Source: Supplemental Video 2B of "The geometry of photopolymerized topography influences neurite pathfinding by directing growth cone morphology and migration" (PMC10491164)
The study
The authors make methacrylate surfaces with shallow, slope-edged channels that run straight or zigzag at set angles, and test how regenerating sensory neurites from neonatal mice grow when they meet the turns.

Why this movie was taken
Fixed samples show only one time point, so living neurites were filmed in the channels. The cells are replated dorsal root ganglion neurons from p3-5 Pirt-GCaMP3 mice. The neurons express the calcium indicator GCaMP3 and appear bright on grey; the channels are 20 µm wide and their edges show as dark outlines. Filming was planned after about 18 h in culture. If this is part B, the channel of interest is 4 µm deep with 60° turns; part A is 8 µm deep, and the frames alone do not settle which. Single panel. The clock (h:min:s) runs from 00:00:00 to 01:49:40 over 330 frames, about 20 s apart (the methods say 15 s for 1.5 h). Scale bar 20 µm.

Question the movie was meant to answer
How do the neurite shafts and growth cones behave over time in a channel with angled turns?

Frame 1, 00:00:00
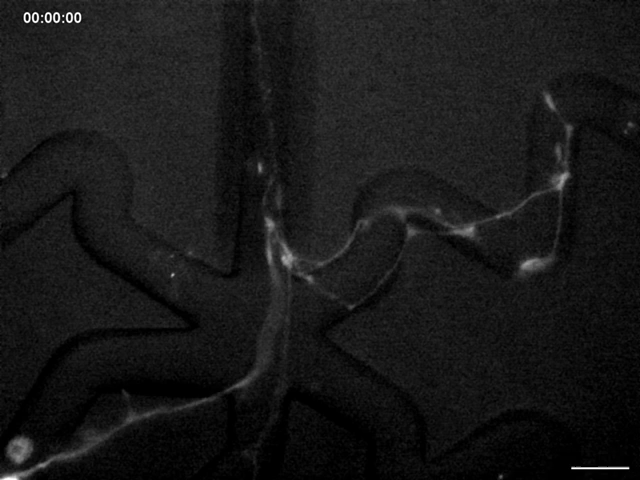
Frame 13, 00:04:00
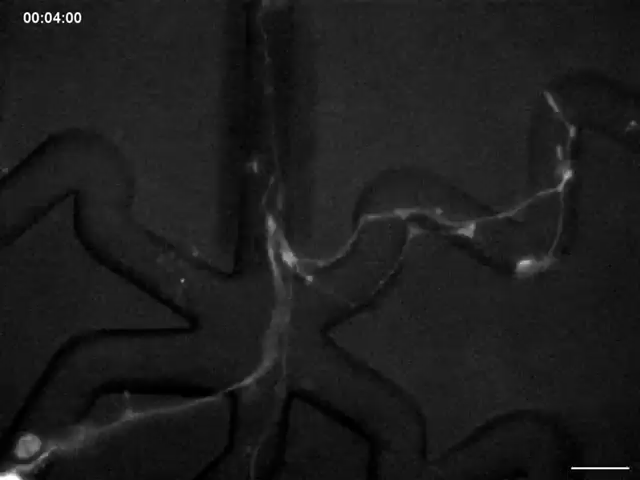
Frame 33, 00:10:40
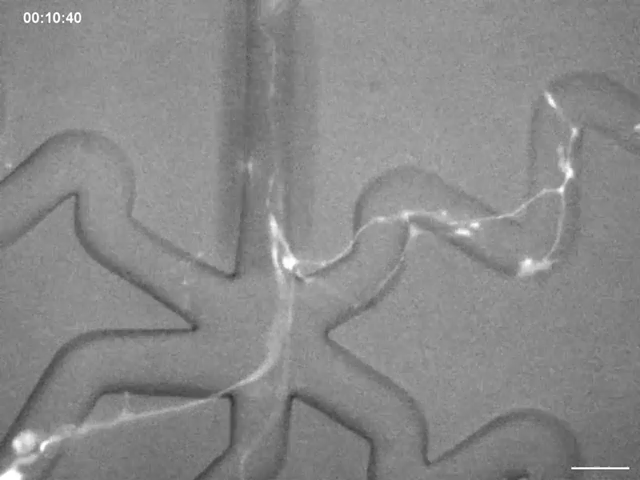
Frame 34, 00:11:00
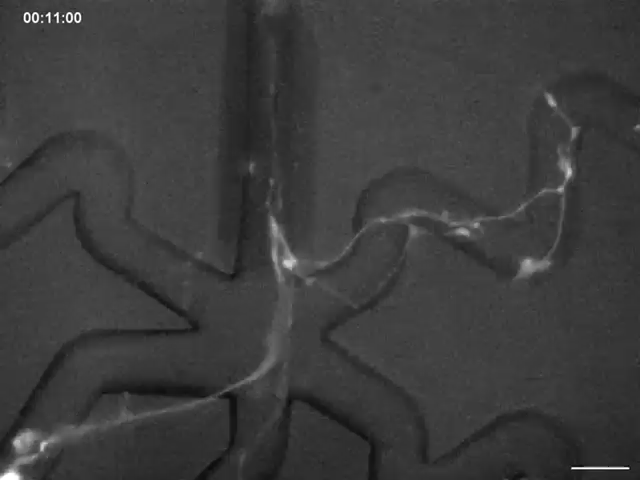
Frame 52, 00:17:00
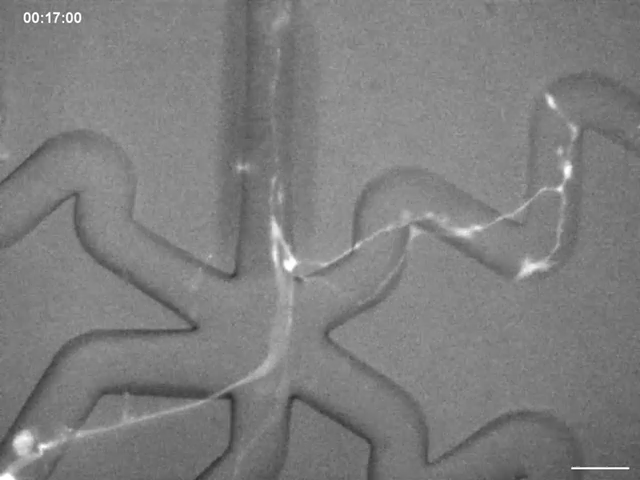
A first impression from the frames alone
A side process keeps its tip on one edge spot, lengthens, then shortens as the parent shaft docks there. Seen: the tip stays at the same place on the channel edge from the first frame. The process lengthens when the shaft draws away (around frames 113-160) and nearly disappears as the shaft swings about 9 µm to the edge, mostly in frames 289-311. The base node ends almost directly below the tip. Inference: a lateral process may act as a contractile tether that reels its shaft onto topography. Established: lateral processes on axon shafts can attach to neighbouring axons and pull on them [PMC5478281]; pulling a shaft onto an engineered edge would be a different use. A veil near the base and pull from outside the field are alternatives.

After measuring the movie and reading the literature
A nerve side-strand shortens, but probably doesn't pull
In one filmed event, a thin strand from a growing nerve fibre stays stuck to one point on a ridge edge and shortens as the fibre slides to that edge, but a part of the fibre away from the strand starts moving first, so the strand does not appear to start the move.

This is one event in one movie. The tests that would settle cause (cutting the process, blocking myosin II, imaging actin and adhesions) cannot be run on it.

What is seen: a thin side process leaves a thick sensory neurite on the plateau and ends at one point on its edge. The tip stays within about 1 µm for some 300 frames. The process is 7-8 µm long at the start, 13-14 µm at frames 113-180, about 10 µm at 260-280 and under 1 µm at the end, as the shaft below moves 9.6 µm to the edge, mostly in frames 288-314. The observation is real.

Is the process a winch? With a fixed tip, its length must fall whenever the shaft approaches, so shortening proves nothing. Three tests do bear on it. Order: a winch should move its attachment first, yet all four columns 6-20 µm to the left start at frames 283-284 and the base at 287-288; at frame 288 the arm has moved about 3-4 µm and the base 0.7-1.5 µm, as also seen by eye. Extent: the largest move, 15.7 µm, is left of the base. Shape: a point pull should raise a tent; during frames 288-305 there is none. The first reader's refuting condition is largely met.

Several results go the other way. The shaft did bulge 2-4 px toward the process at frames 250-280, then lost the bulge as the left arm rose. The process shortened about 0.7 µm, near the noise, before the arm set off. The far right starts later than the base, and before frame 280 no part leads clearly. Late on, the shaft bows 13 px beyond its chord toward the edge, so something adhesive or contractile acts there. The process may therefore help late or guide the landing; I give that 22%, and a starting winch 7%.

The best account is a shaft swing begun by the proximal arm, with a swelling spreading at the plateau corner. Whether outside pull or the swelling drives it is untested.

Docking along a side process was seen in 0 of 3 other movies: media-7 has a kinked shaft with a process and no docking, media-8 many wall-bound strands beside a shaft that stays across its channel. A long straight process in this movie docks nothing either.

The paper reports mobile, reorienting shafts and invokes tension, but not this process. Lateral protrusions pulling on axons are in print (PMC5478281). What remains new is one ambiguous event: low interest.

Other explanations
A. Contractile tether that starts the docking (first reader), about 7%. FOR: fixed tip, base rises almost straight to it, bulge toward the process at frames 250-280. AGAINST: base neither first nor furthest, no tent during docking.

B. Process under tension assists late, or anchors and guides, while other forces start the move, about 22%. FOR: base lands at the tip; late bow beyond the chord; pre-docking bulge. AGAINST: no tent during docking. The kink at frames 140-200 points only roughly toward the process (my estimate, about 50° off) and fits substrate adhesion of the node equally well.

C. Swelling or veil crawling to the edge as motor (inside the best explanation). FOR: it sits where displacement is largest. AGAINST: x=70, largely outside it, starts equally early. Not separable from outside pull.

D. Drift, refocus or splice artefact, about 3%. AGAINST: drift-corrected, fixed tip, no extra motion at brightness jumps.

Comparators: a longer vertical process here, from near (297,280) to a plateau corner near (298,397), stays about the same length from about frame 110 on and docks nothing (a check picture, by eye). Media-7: kink with a side process, no docking. They show that such processes need not dock a shaft, not that this one did not pull.

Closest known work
Nearest opened: PMC5478281 (passages): olfactory axons; thin lateral protrusions "can attach to nearby axons and pull on them", and shafts zip by adhesion against tension. Same: side processes on shafts, lateral shaft motion, progressive contact. Differs: axon-axon, not axon to an engineered edge. Left as new: only the description of one shaft reaching an edge where its side process was already anchored.

PMC10491164 (source, opened): shaft reorientation in these cultures; no side processes as tethers found.

PMC11376539 (opened in part): same group and system, calcium signalling; shafts holding turns, no side processes in the passages found.

PMC3765352 (opened in part): filopodia and neurites crossing low ridges; no shaft pulling in the passages found.

PMC3012734, PMC12457675 (abstract openings only): filopodia and actin dynamics sensing nanotopography; no shaft towing mentioned there.

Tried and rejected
Brightest-spot node tracking failed at frames 50, 130 and 240; values dropped. Process contrast as a tension proxy rejected: shaft glow enters the profile after about frame 290. Length against shaft-edge distance not used as evidence: with a fixed tip they are the same quantity. Hidden time gaps at brightness jumps tested, not found. Whole-shaft straightening alone rejected for the late phase. An earlier draft of mine said the shaft showed no bulge before docking; the a check numbers contradict that and it is corrected.

